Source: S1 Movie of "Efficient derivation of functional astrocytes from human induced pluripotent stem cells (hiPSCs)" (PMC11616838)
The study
The authors turn neural progenitor cells, derived from human induced pluripotent stem cells of healthy female donors, into astrocytes in culture. Cells spend 21 days in an induction medium with 2% serum, then 21 days in a serum-free maturation medium with CNTF. The authors check markers, gene expression, cytokine secretion and calcium activity.

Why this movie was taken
It is part of the functional tests. It shows line BIOT.009 at the astroglial progenitor stage (Day 21); companion movies show a second line, BIOT.021, and the Day 42 stage. Live cells were loaded for 60 minutes with the calcium indicator dye Fluo-4 (green, brighter when calcium inside the cell rises), with probenecid, which blocks organic anion transporters. No stimulus is described; the recording is of spontaneous activity. Single panel, 20x objective, automated widefield-type imaging with a FITC filter, one image per second for 5 min (301 frames). No clock or scale bar is visible in the frames supplied.

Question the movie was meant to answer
Does calcium inside these unstimulated progenitor cells change over time, and if so, in which cells, when and how?

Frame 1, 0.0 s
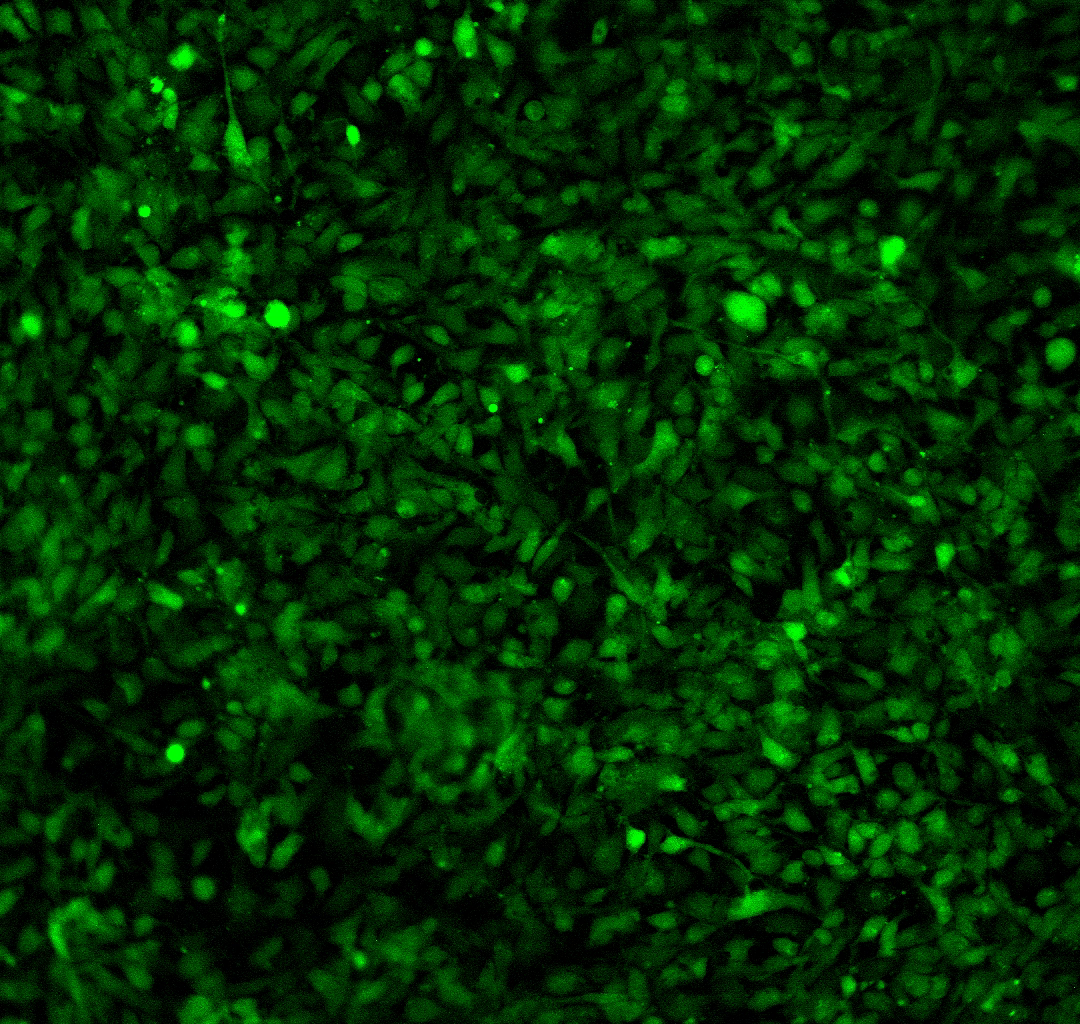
These astroglial progenitors form a crowded, nearly continuous sheet, piled up in places. Most have compact polygonal or spindle-shaped bodies, and a few extend long thin processes, so the culture is mixed in form, as expected halfway to astrocytes; morphology alone cannot say whether the process-bearing cells are glial or neuron-like.

In astroglia generally, resting cytosolic calcium is held near 100 nM by pumps in the plasma membrane and endoplasmic reticulum. Spontaneous rises usually begin when ATP or glutamate activates Gq-coupled receptors and IP3 opens ER calcium channels; store-operated entry prolongs them, and SERCA pumps end them over seconds to tens of seconds. Gap junctions and released ATP can carry a rise to neighbours. The recording asks whether progenitors already do this unprompted, and whether alone or together.

At this instant most cells hold dim, fairly even Fluo-4 signal, consistent with low resting calcium and intact membranes retaining the dye. Scattered cells are much brighter. The angular ones still seated in the sheet could be caught mid-transient, whereas the smooth round ones are probably stressed, dying or, less likely, dividing cells. Because Fluo-4 is not ratiometric, dye load and cell thickness also set brightness, so only change over time will separate active cells from merely bright ones.

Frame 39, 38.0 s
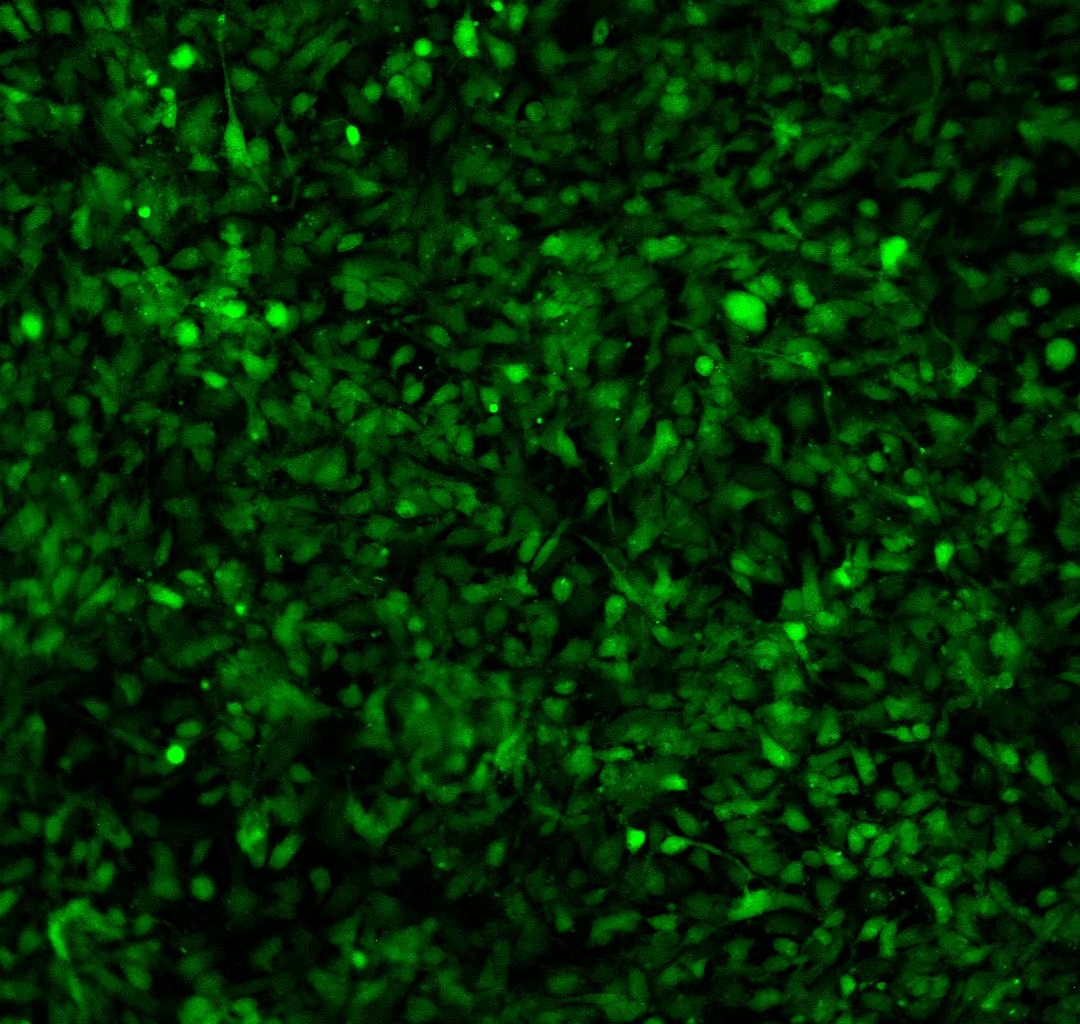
Within this mostly quiet sheet, a few progenitors already produce spontaneous calcium transients. Two cells far apart at one margin of the field fire almost together: one rises more than fourfold in Fluo-4 signal between about 32 and 34 s, the other roughly doubles between 35 and 37 s, and the second is still near its peak at 38 s. Such steep rises fit a burst of ER release, probably through IP3 receptors. No cells between them light up in order, so a travelling wave is unlikely.

A seated cell just below and to the side of the brightest cluster starts high, loses about half its excess by 18-20 s and is still drifting down at 38 s. That fits SERCA and plasma-membrane pumps clearing calcium after an event that began before the recording.

The bright, smooth round cell beside that cluster shrinks steadily, its bright profile losing over a quarter of its area by 38 s. This gradual contraction in a loosely attached cell suggests retraction, dye leakage or slight loss of focus more than calcium recovery.

Most angular bright cells, and the process-bearing ones, hold steady, which favours heavy dye loading or sustained high calcium over a transient.

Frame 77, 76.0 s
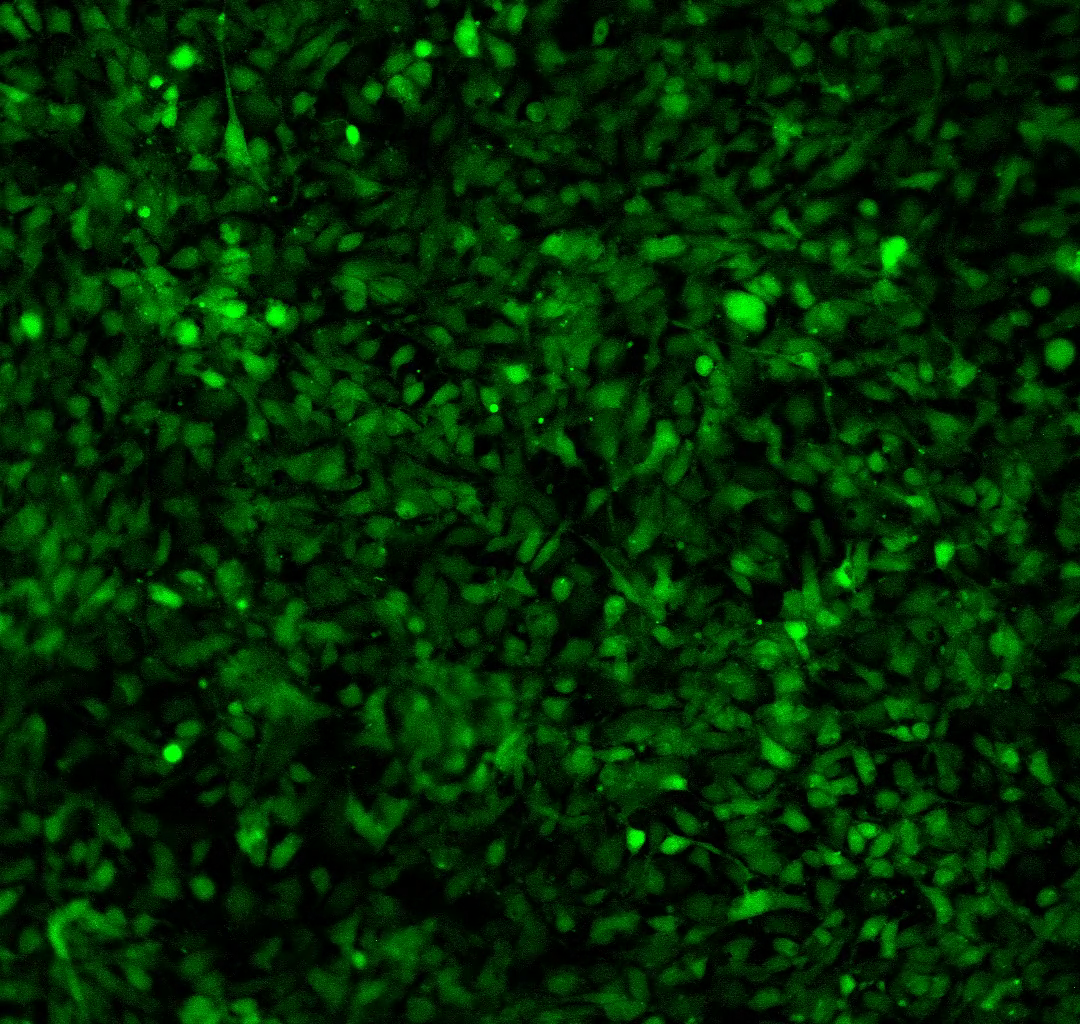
The progenitors clear the calcium released earlier while a few new, isolated rises begin; most cells stay near their own baseline. The two cells that fired at the margin before 38 s recover at different speeds: one loses half its excess by about 49 s, the other only by about 68 s. A fast rise followed by a slow, smooth decay with the cell in place is what SERCA and plasma-membrane pumps would produce once ER release stops.

The seated cell beside the brightest cluster, which was recovering at the start, reaches its lowest level by about 60 s and then jumps again between 69 and 73 s. A second rise in the same cell suggests that its stores had refilled enough to release again, although movement of the cell is not excluded.

An angular, process-bearing cell above the central gap brightens slowly, by roughly a third over the interval. So gradual a climb fits influx or leak outpacing pumping better than a burst of release.

No wave or shared rhythm links these cells. The brightest angular and round cells stay bright throughout, longer than a typical single astroglial transient, further favouring heavy dye loading, thickness or sustained calcium overload.

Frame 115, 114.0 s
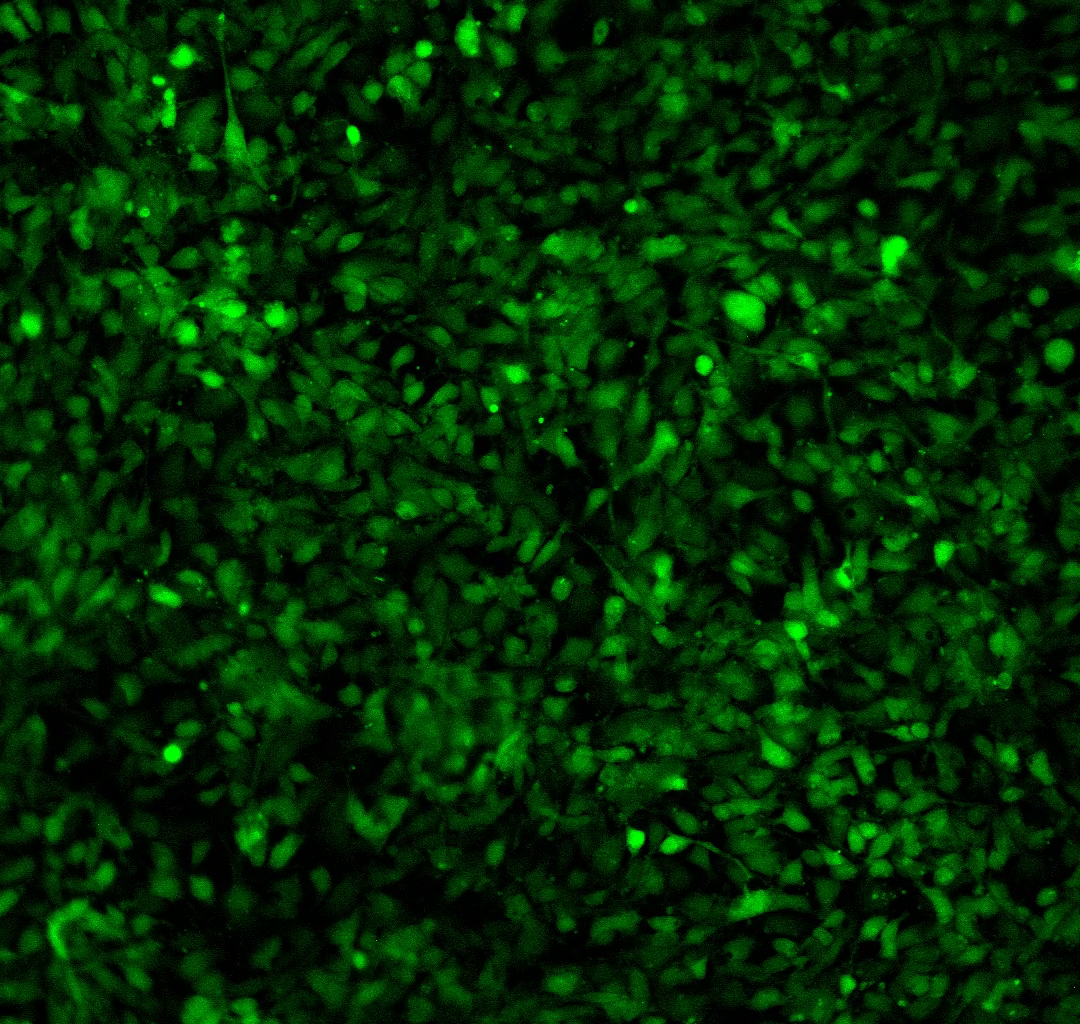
Two separate progenitors start clear calcium transients. A small, rounded cell in the upper middle of the sheet stays near baseline to about 98 s, reaches half its rise at about 103 s and doubles by 111 s. A seated cell beside the central gap climbs over nearly the same seconds, from about 97 to 112 s, to more than twice its earlier signal. Rises of 8-15 s fit IP3-driven ER release outpacing SERCA, perhaps prolonged by store-operated entry. The rounded cell's shape leaves open calcium leaking into a stressed cell; a return to baseline would favour a true transient.

Neighbours of neither cell follow in order, so gap junctions or released ATP are not recruiting them detectably; the two cells are far apart, and their similar timing may be chance.

The angular, process-bearing cell above the gap completes its slow climb at about 94 s, near twice its starting signal, and is falling by 114 s, so its calcium change reverses. The small round body near the long-process cell shifts and changes shape as its signal fluctuates, so movement or blebbing explains it at least as well as calcium. Activity remains sparse.

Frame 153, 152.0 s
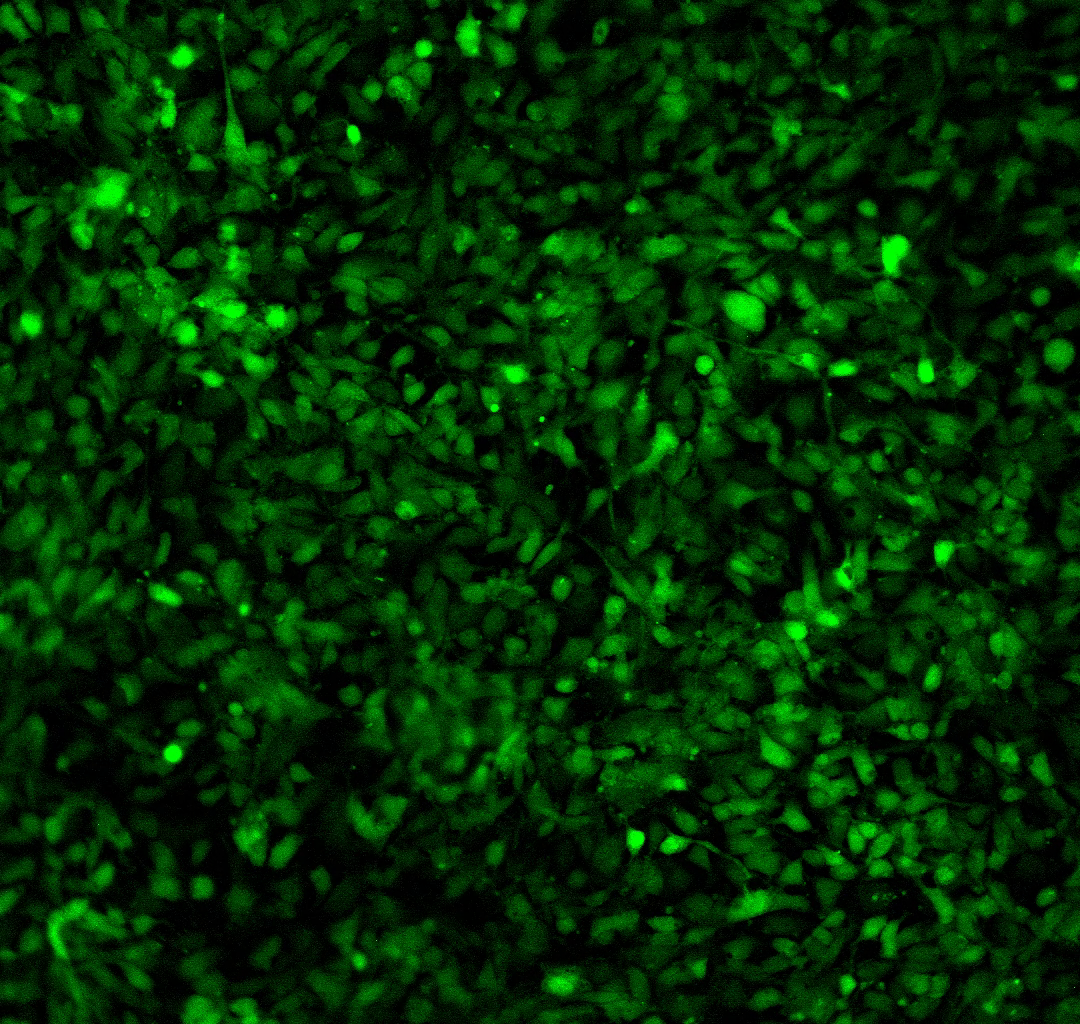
Several progenitors now produce spontaneous calcium transients, clear evidence that unstimulated Day 21 cells are active. A broad cell in the upper cluster near the long-process cell creeps up from about 90 s, crosses half its rise at 124 s and peaks at 138 s, at over 2.5 times its baseline. A slow foot and then a steep rise fits calcium feeding back on IP3 receptors until ER release becomes regenerative.

It does not fire alone. A curved cell directly beneath it nearly doubles over the same period, and another on the other side of the long-process cell reaches half its rise at 123 s and peaks at 132 s. Such grouping would fit gap-junction IP3 or local ATP, though the near-simultaneous rises show no clear direction of spread.

The rounded cell that rose before 114 s falls by half at 122 s, and the seated cell beside the central gap by 146 s, supporting clearance by SERCA and plasma-membrane pumps. The rounded cell rises again near 150 s.

Near a branched process-bearing cell, one compact cell crosses half its rise at 138 s and a second at 144 s; two cells cannot establish spread. A cell at the sheet's far edge rises at about 144 s.

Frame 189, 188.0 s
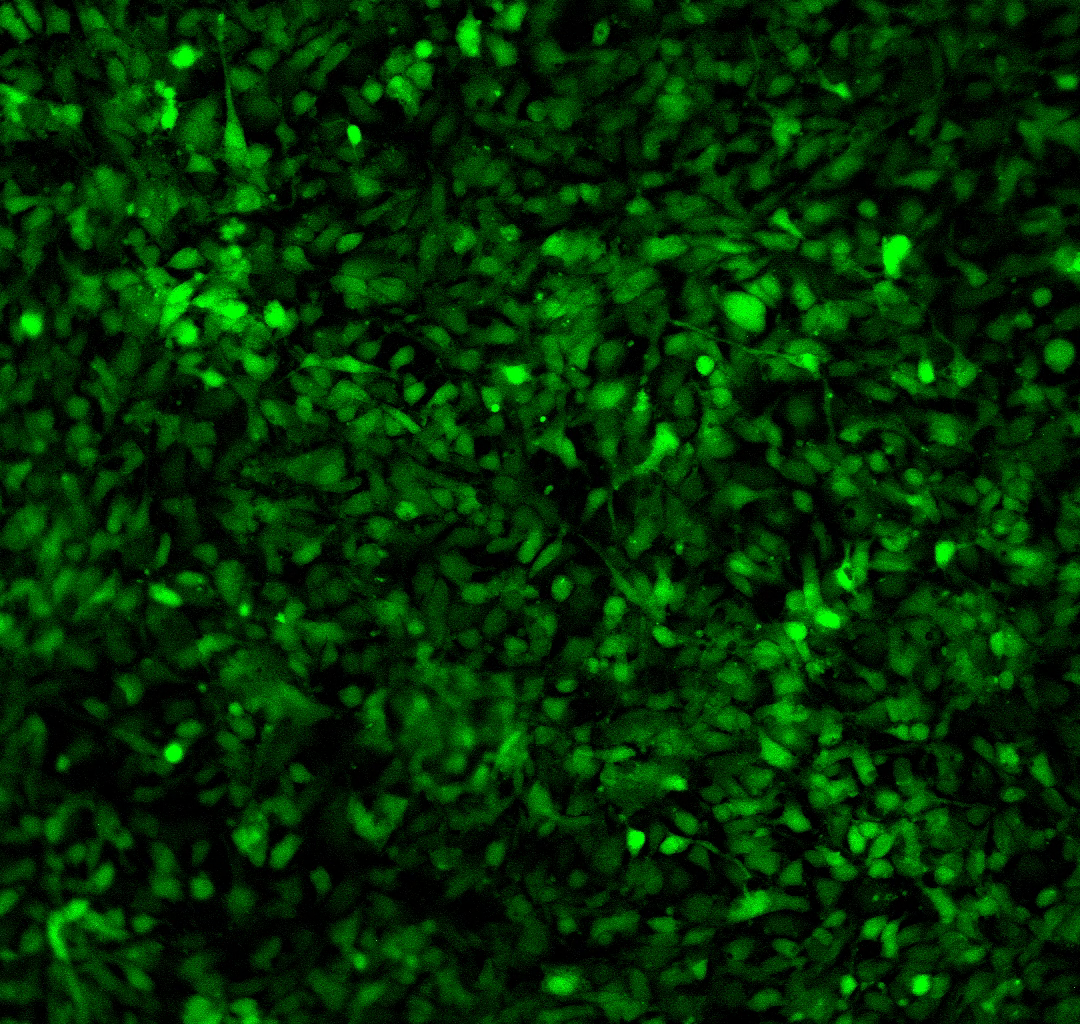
The Day 21 progenitors complete some calcium transients while others begin, so activity passes between scattered cells without a wave. The broad cell near the long-process cell declines gently from about 140 s, then steeply after 160 s, and is back at its starting level by about 178 s. Its event, about 46 s wide at half height, fits release or store-operated entry tapering before SERCA and plasma-membrane pumps clear the cytosol; full recovery argues against calcium overload.

A small cell in the lower middle of the sheet peaks at about 170 s and loses half its excess by 182 s, a much briefer event. Of the two compact cells near the branched cell, one recovers by about 175 s while the other stays raised at 188 s, so release lasts unequally even in near neighbours.

A thin, process-bearing cell climbs slowly from about 145 s and crosses half its rise at 169 s. A spindle-shaped cell in the dense upper cluster, some distance away, rises later and faster, crossing half at 180 s. Their unequal starts favour independent release over one shared ATP cue. A rounded cell near the lower edge crosses half its rise at about 181 s and is still bright at 188 s.

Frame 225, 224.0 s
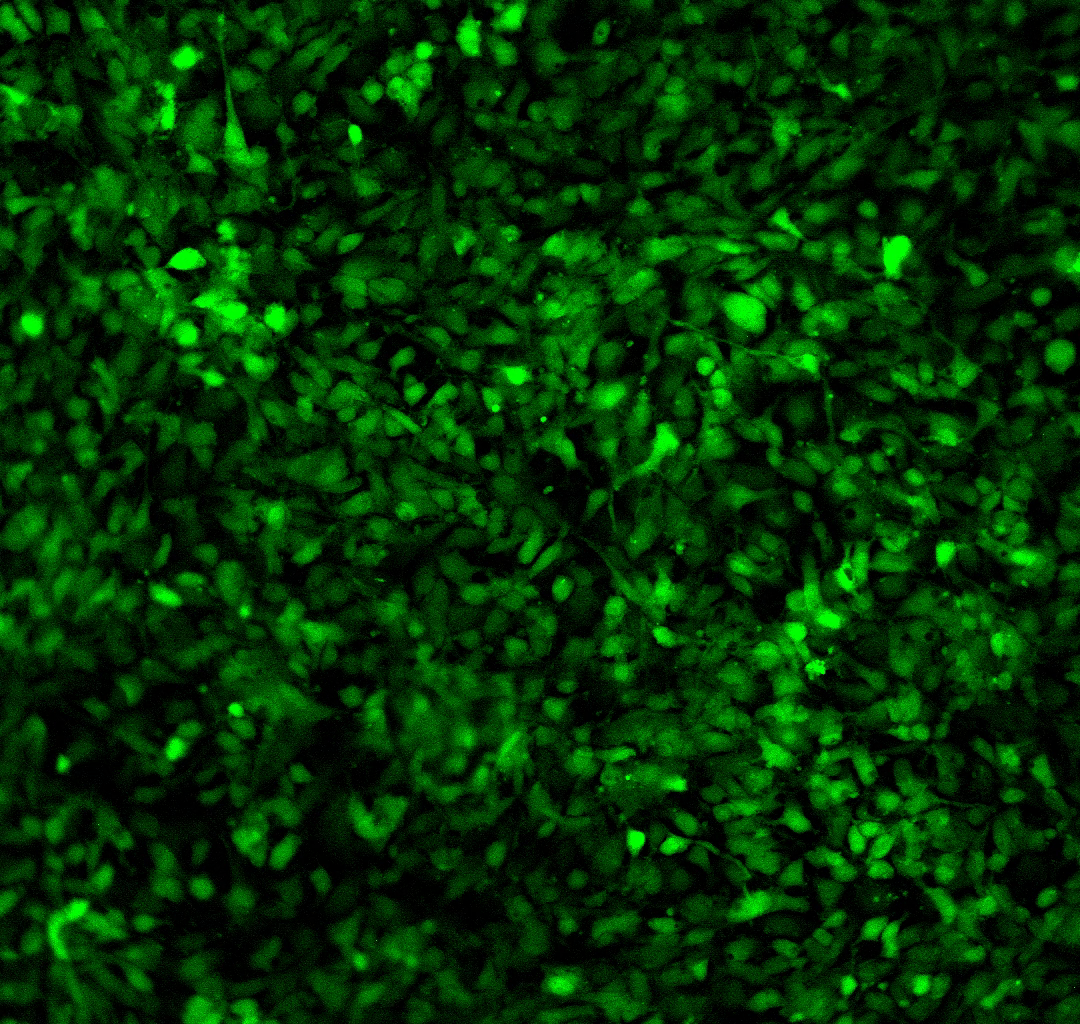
Calcium rises keep switching between individual progenitors, and one turnover occurs between near neighbours. The spindle-shaped cell in the dense upper cluster falls steeply between 195 and 203 s; the distant process-bearing cell loses half its excess at about the same time but more gradually. They began about 11 s apart, so similar endings are weak evidence for a shared cue.

As the spindle cell recovers, an almond-shaped cell just above it, which had been creeping up since about 160 s, rises steeply to about 206 s and stays high through 224 s. Because it was already rising before the spindle cell fired, its own ER release is at least as likely a cause as ATP or gap-junction IP3 from that neighbour.

Elsewhere, one cell toward the near side edge and another beside the long-branched cell cross half their rise at 195-196 s and fall by half at 218-220 s. The rounded cell near the lower edge starts to recover after about 218 s.

Beside the brightest cells near a gap, a ragged cell breaks into a compact cluster of rounded lobes as its signal nearly doubles by 221 s. Calcium rising with blebbing fits injury or early death better than ordinary signalling.

Most cells have also brightened slightly since about 100 s, from slowly rising resting calcium or an imaging shift.

